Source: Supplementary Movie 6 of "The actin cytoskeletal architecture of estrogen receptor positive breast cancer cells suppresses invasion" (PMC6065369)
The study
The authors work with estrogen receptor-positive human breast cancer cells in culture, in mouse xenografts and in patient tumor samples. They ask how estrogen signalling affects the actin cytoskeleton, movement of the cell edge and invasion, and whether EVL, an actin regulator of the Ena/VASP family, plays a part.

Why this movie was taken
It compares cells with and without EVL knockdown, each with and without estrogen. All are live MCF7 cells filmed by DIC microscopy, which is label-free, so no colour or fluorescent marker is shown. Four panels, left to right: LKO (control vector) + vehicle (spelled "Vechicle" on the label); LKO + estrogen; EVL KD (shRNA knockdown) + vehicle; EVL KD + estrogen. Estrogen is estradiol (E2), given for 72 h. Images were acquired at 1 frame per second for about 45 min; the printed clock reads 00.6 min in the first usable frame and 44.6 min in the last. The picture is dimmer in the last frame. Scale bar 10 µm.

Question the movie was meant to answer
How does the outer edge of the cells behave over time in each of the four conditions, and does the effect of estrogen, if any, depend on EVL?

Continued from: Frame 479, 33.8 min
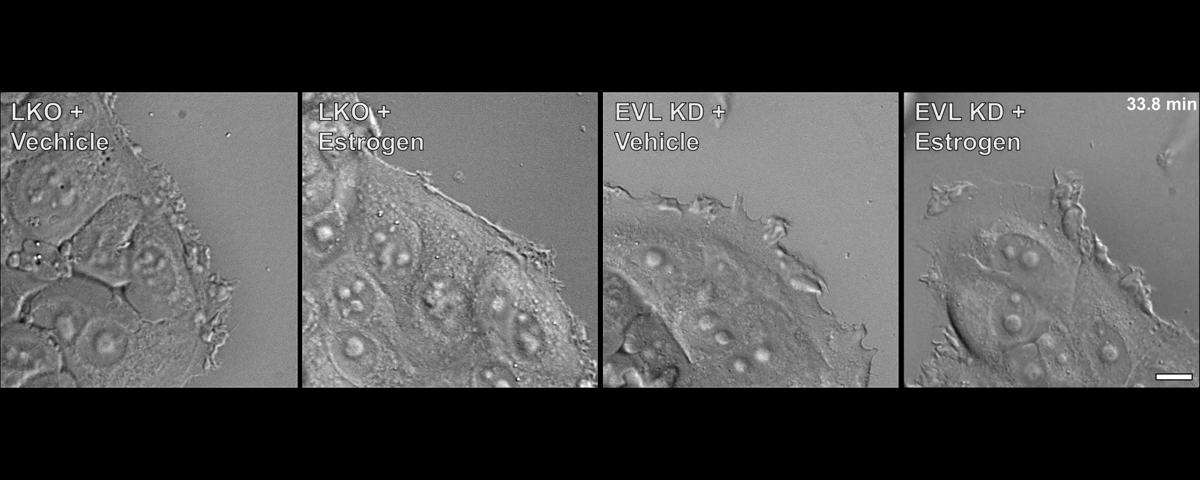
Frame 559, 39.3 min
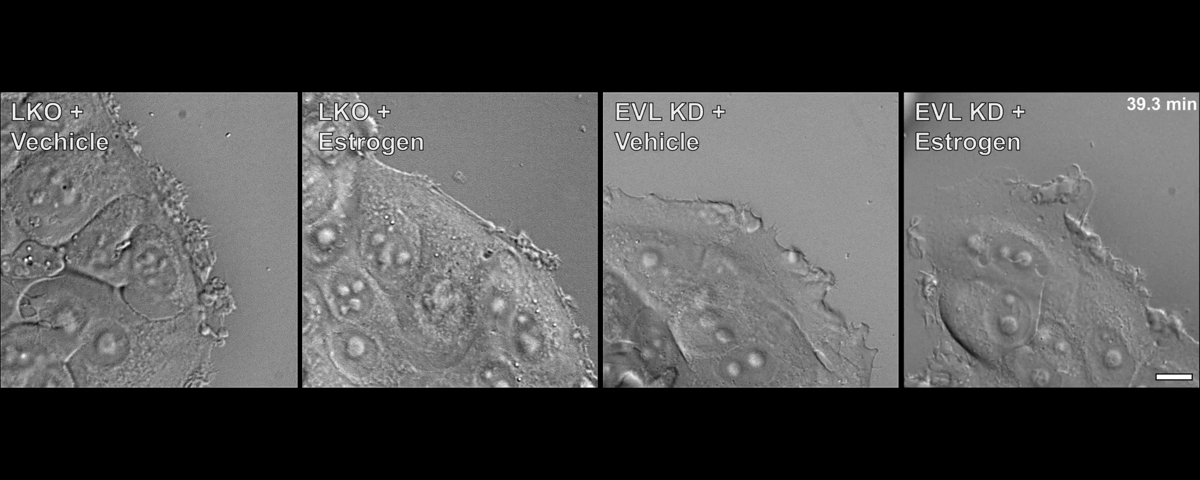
EVL-depleted cells on estrogen pass through another full ruffling cycle at the tip. By about 35.5 min an upturned band rejoins the two corner ruffles across the flat rim. It splits about a minute later, the folds at one corner fade, and by 38.3 min one large ruffle stands near the other corner. A thin-edged loop of membrane then opens beside it by 39.3 min. The band's rapid return fits lifting along the whole rim better than one travelling wave, with local differences in actin assembly or adhesion probably deciding which folds survive. A small cup at the base of the corner ruffle rounds off, separates by 35.4 min and moves inward as a ring that tightens into a round vesicle by 36.4 min. This is the clearest sign yet that collapsing ruffles form macropinosomes, though fluid uptake is not shown.

EVL-depleted cells on vehicle broaden the shoulder fold into a rounded sheet by 36.5 min, which then crumples into spiky folds. Even so, the margin there stays about 3 µm beyond its position at 28 min, so protrusion has become lasting spreading.

Vehicle controls keep thick clusters. Estrogen-treated controls gather their long ridge into a compact cluster, leaving a smoother, almost fixed border beside it.

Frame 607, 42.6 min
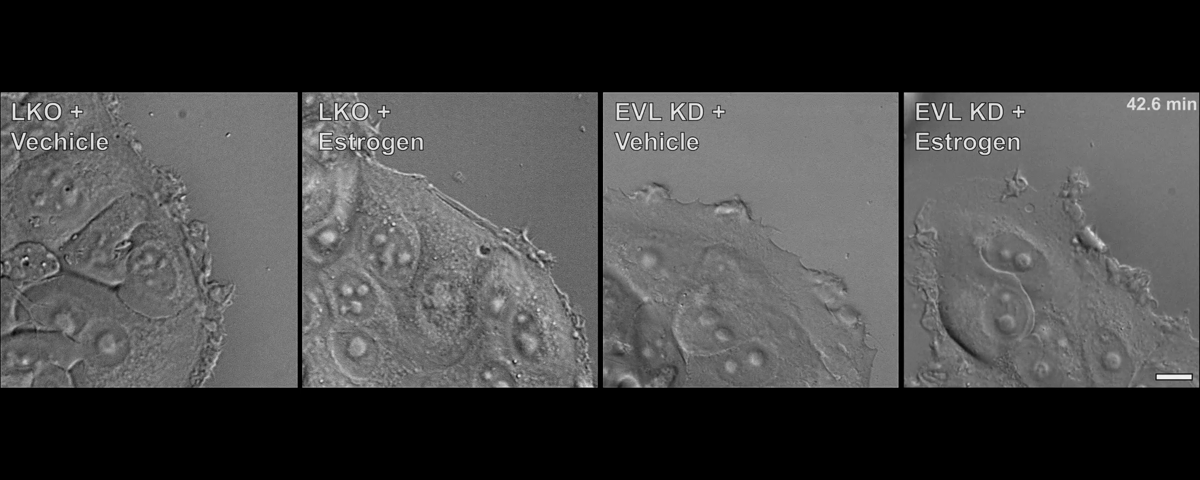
EVL-depleted cells on estrogen close the thin-edged loop instead of spreading from it. The loop gathers into a tall, elongated fold by about 40.4 min, while a low, fragmented band spans the rim beside it. By 42.6 min that band has shrunk to a small separate tuft, and the tall fold has broken into a chain at the corner leading onto the flank. The loop was therefore probably lifted, unanchored membrane whose adhesions failed. Two round vesicles come free from the base of the collapsing ruffle by about 40.6 min, touch, and merge into one larger vesicle between 42.0 and 42.6 min. Macropinosomes fuse in this way in macrophages (PMC8355319), which strengthens that reading.

EVL-depleted cells on vehicle first trade the crumpled shoulder folds for a thin, finely serrated edge. Ruffles then rise again on the upper margin by 41.8 min, and rounded folds gather on the lower flank. The notch between them partly fills, so limited spreading may accompany the flattening.

Vehicle controls thin their clusters into a lower fringe. Estrogen-treated controls draw their compact cluster into a narrow ridge on a nearly fixed border, and a round vacuole behind it enlarges. Sharper junction outlines in the EVL-depleted cells may reflect focus drift.

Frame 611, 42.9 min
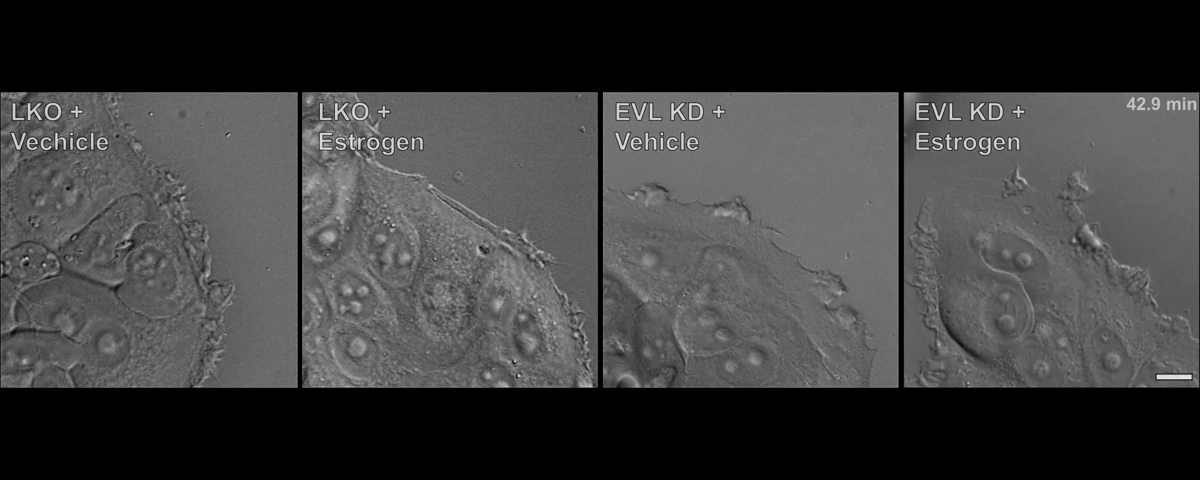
The ruffles keep turning over during these 18 seconds while all four attached margins stay essentially in place, as in the earlier short intervals. The clearest directional change is in EVL-depleted cells on vehicle. A slender process beside the upper ruffle lengthens steadily by roughly a micron or two and reaches over the shallow notch, while the concave edge beneath barely moves. That speed suits actin assembly in a filopodium-like bundle, or a narrow lamellipodial lip seen side-on. It has not yet filled the notch, so it is extension without demonstrated spreading.

EVL-depleted cells on estrogen tighten the tall fold at the corner into a more compact knob, and the separate tuft sharpens into a spike; neither gains ground, again fitting lifted, poorly anchored membrane. Estrogen-treated controls keep their narrow ridge, with only the spiky tuft at its end changing shape, and vehicle controls shuffle the folds in their fringe. The estrogen contrast is unchanged.

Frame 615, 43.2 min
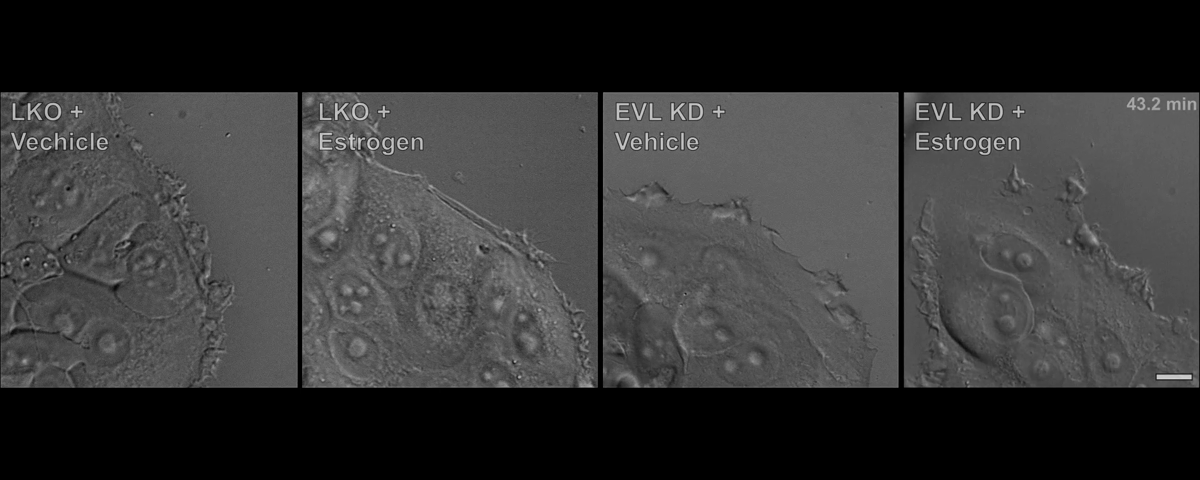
The slender process on the EVL-depleted vehicle cells stops lengthening and tips back toward its own margin. Its tip reaches slightly farther out at first, then swings about a micron toward the shallow notch while the shaft looks thicker and its length hardly changes. The concave edge beneath stays still, so the previous interval's steady growth was brief and has not become spreading. A process that pivots while keeping its length is probably free of the substrate near its tip. Rearward actin flow or membrane tension could fold such a bundle or narrow lip back, and the thickening suggests a lip rolling over more than a lone filopodium.

EVL-depleted cells on estrogen let the compact knob at the corner shrink and lose its sharp relief, while folds farther along the flank become spikier; the tip gains no ground. Estrogen-treated controls hold their narrow ridge and vehicle controls their clustered fringe, with only small changes in the folds.

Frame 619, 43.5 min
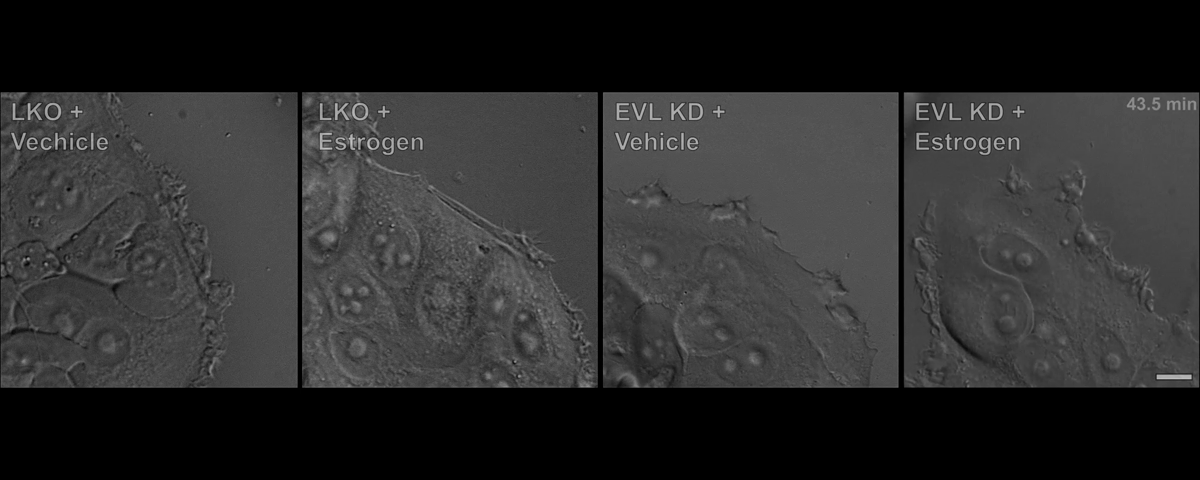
The slender process on the EVL-depleted vehicle cells folds down into a thick, stubby lip. Its free tip shortens and curves toward the notch, and by 43.5 min what remains is a dark-edged lip lying along the scalloped margin, while the concave edge beneath stays put. It therefore grew, pivoted and folded back within about a minute without adding clear attached area. This favours a narrow lamellipodial lip that never anchored at its tip over a lone filopodium, probably drawn in by rearward actin flow or membrane tension. Next to it, the upper ruffle grows a few short spikes, so actin assembly continues nearby.

EVL-depleted cells on estrogen fray the tall ruffle at the tip's corner into a broader tuft, and the spiky flank folds curl into a looser chain, again with no ground gained. Estrogen-treated controls keep their narrow ridge, with only the spiky tuft at its end rearranging, and vehicle controls just shuffle folds. The overall dimming is an imaging effect, so fainter edges do not mean flatter membrane.

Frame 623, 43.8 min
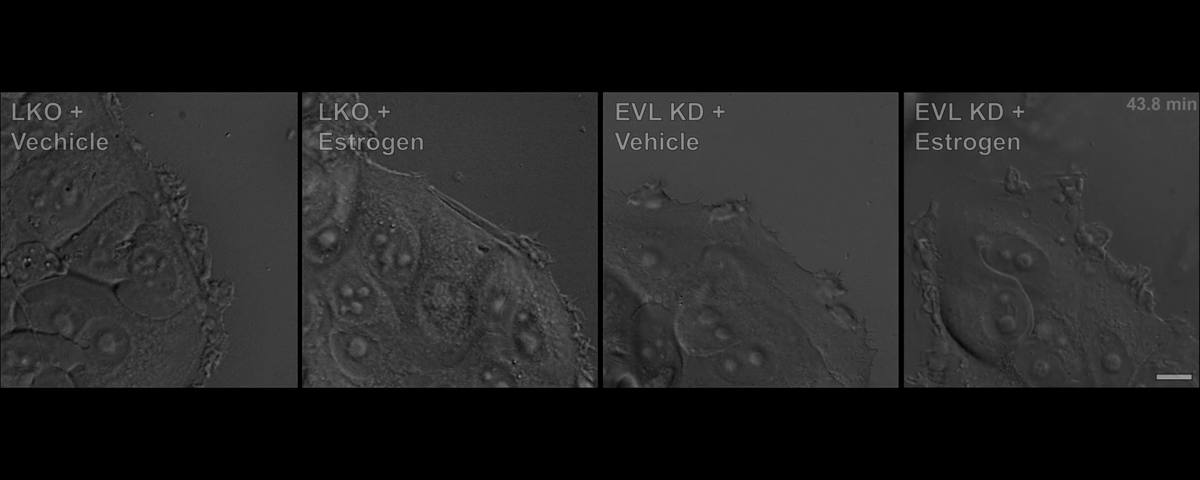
EVL-depleted cells on estrogen continue to turn lifted membrane over without spreading. Just behind the tip's corner, a compact fold on the flank opens into a rounded loop over about 18 seconds, while the tall ruffle at the corner draws from a broad tuft into a narrower, flat-topped fold. The attached rim beneath gains no ground. Actin assembly is probably inflating or unrolling one fold as a neighbour collapses. The loop resembles earlier ones that closed again, and a closing loop could become a macropinosome, though this one releases no vesicle here.

EVL-depleted vehicle cells take down the stubby lip left by the folded process: it frays into short spikes and loses height, while the concave edge beneath holds. Its lifted membrane is probably being resorbed without anchoring.

Estrogen-treated controls keep their narrow ridge straight and its pointed end fixed, and the shallow concave edge next to it does not move. This steadiness would suit a border held by contractile actin bundles, but DIC cannot show them. Only the tuft at the ridge's other end changes, its spikes becoming shorter. Vehicle controls shuffle their folds.

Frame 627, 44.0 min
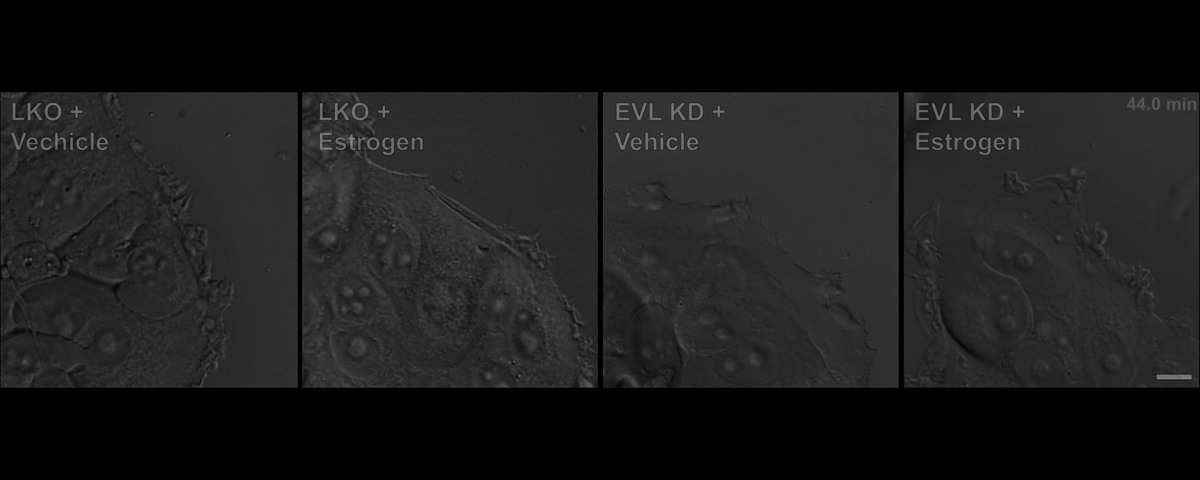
EVL-depleted cells on estrogen begin another joining phase at the tip. Over about 12 to 15 seconds, the tall corner ruffle sends a low fold sideways until it nearly meets the small separate tuft, although the attached rim does not advance. Earlier bands rejoined the folds in the same way, so the actin machinery along this rim is probably still primed between visible ruffles. On the flank, the rounded loop from the last note collapses into an irregular knot and then a smaller fold. That fits lifted membrane falling back, and no vesicle is seen to form from it.

EVL-depleted cells on vehicle flatten a thin, curved lip beside the upper ruffle while the taut notch below it holds still. The ruffle keeps its fine spikes, so this is local loss of a lip, with no retraction of the whole edge. Estrogen-treated controls hold their straight ridge and reshape only its end tuft, and vehicle controls shuffle folds. The contrast between conditions is unchanged.

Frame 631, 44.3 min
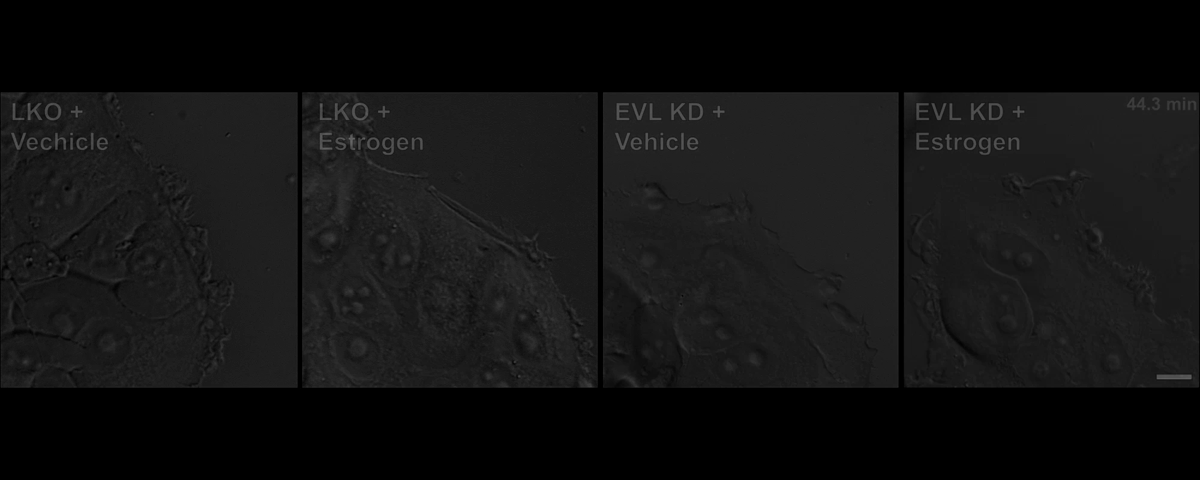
EVL-depleted cells on estrogen complete the joining phase that began at the tip. The low fold becomes a thin, nearly continuous upturned band linking the small tuft to the corner ruffle, which loses height as the band takes shape, while the attached rim stays put. Lifted membrane is probably being redistributed along a rim that still assembles actin, so this again remodels the edge without spreading it. On the flank, the small fold left by the collapsed loop rounds into a compact knob, so that site is re-folding.

EVL-depleted cells on vehicle extend one spike of the upper ruffle by about a micron within several seconds; it then bends without clear further growth, suggesting a weakly anchored actin bundle. Just below it, separate scallops merge into a short continuous lip, so the lip loss noted earlier was local and brief. The taut notch farther down stays still.

Estrogen-treated controls keep their straight ridge and reshape only its end tuft, and vehicle controls barely change.

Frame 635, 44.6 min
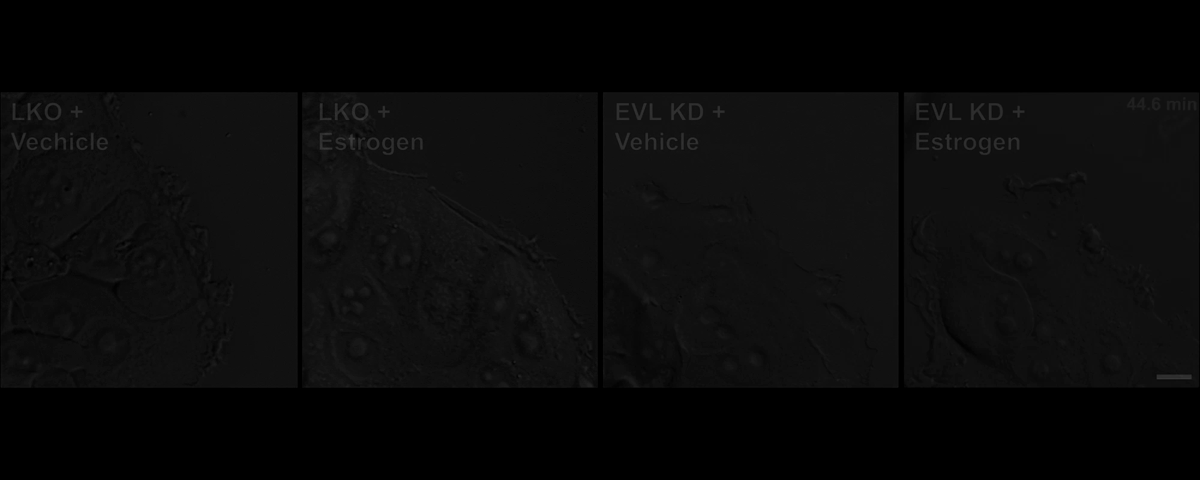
The membrane folds keep their arrangement over these last 18 seconds, and no attached margin clearly advances or retracts. In EVL-depleted cells on estrogen, the upturned band at the tip persists and becomes straighter and more even between the small tuft and the corner ruffle. The joined state therefore lasts beyond its formation, probably because actin assembly now supports the lifted rim along its length, though the rim still gains no ground. EVL-depleted vehicle cells keep their bent spike without clear growth. The short lip below it looks fainter, but the picture is dimming, so that is not evidence of collapse. Estrogen-treated controls hold their straight ridge, and vehicle controls their clustered fringe.

Across the movie, estrogen-treated controls have the steadiest border with the shallowest ruffles, whereas EVL-depleted cells on estrogen ruffle vigorously. This supports estrogen restraining edge activity through EVL, possibly by promoting contractile actin bundles, which DIC cannot show. One field per condition cannot prove it.

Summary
MCF7 islands remodel their free edges by repeatedly lifting, folding and collapsing membrane, probably driven by actin assembly that often fails to gain lasting adhesion. Folds rise at the rim and drift rearward over minutes. Vehicle controls kept thick ruffle clusters. Estrogen-treated controls had the steadiest border, with shallow ruffles that by about 42 min formed a narrow, straight ridge; one fan of projections stayed active until about 17 min. EVL-depleted cells on vehicle began with taut arcs, which ruffles replaced between about 3 and 7 min. After a lull, they advanced from about 23 min, ending roughly 3 µm farther out on average and 4 to 5 µm on parts of the shoulder; the other fields changed by about 1 µm or less. EVL-depleted cells on estrogen ruffled most vigorously: tip folds joined into upturned bands (about 2, 11, 14.5, 20, 30.5, 35.5 and 44.3 min) and split again, with local advance of about 4 µm at one corner. Estradiol can provoke ruffles within minutes in T47-D cells, but these fade within an hour (PMC2375059), so 72 h shows adapted states.

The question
The movie answers partly. In controls, estrogen goes with a nearly fixed border and lower ruffles, compared with persistent thick clusters on vehicle (7.2, 28.2 and 43.2 min). In EVL-depleted cells, estrogen does not bring a quiet edge: tall folds turn over throughout, and vehicle cells also ruffle and spread. Typical rearward drift of folds, sampled at four or five places per field, was about 0.3 to 0.8 µm/min in both control fields and 0.5 to 2.8 µm/min in the EVL-depleted fields, with or without estrogen. This supports estrogen restraining edge activity in an EVL-dependent way, and suggests that EVL also slows ruffling without added estrogen. A companion movie agrees: eGFP controls ruffle broadly on the receptor blocker fulvestrant, whereas eGFP-EVL cells keep a smooth border. EVL could promote contractile bundles that steady the edge, but DIC cannot show them. One field per condition is weak evidence, as the taut early edge of EVL-depleted vehicle cells shows; replicates and EVL rescue are needed.

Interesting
1. Tip ruffles in EVL-depleted, estrogen-treated cells repeatedly join and split. The rim may act as an excitable actin system, with adhesion deciding which folds survive. The cycles are clear; the mechanism is a guess. Image F-actin and paxillin together, and perturb Arp2/3 or Rac.

2. Collapsing ruffles in those cells appear to form macropinosomes. A cup rounds off and moves inward as a vesicle (35.4 to 36.4 min), and two vesicles freed at a ruffle's base merge (42.0 to 42.6 min), as macropinosomes do in macrophages (PMC8355319). Confidence is moderate, since fluid uptake is not shown. The vacuole behind the estrogen-control border is less telling: one was there from the start, vanished by about 28 min, and one reappeared nearby by about 35 min. Test fluorescent dextran uptake with and without EIPA in all four conditions.

3. One nucleus in the estrogen-treated control loses its distinct nucleoli, breaking up gradually from about 30 min into a round, granular pattern by 42 min, while nuclei beside it keep theirs. That makes focus change unlikely and early prophase plausible, since estradiol is mitogenic in these cells. Confidence is moderate. Film longer with labelled histone, and check whether mitotic entry alters the nearby edge.

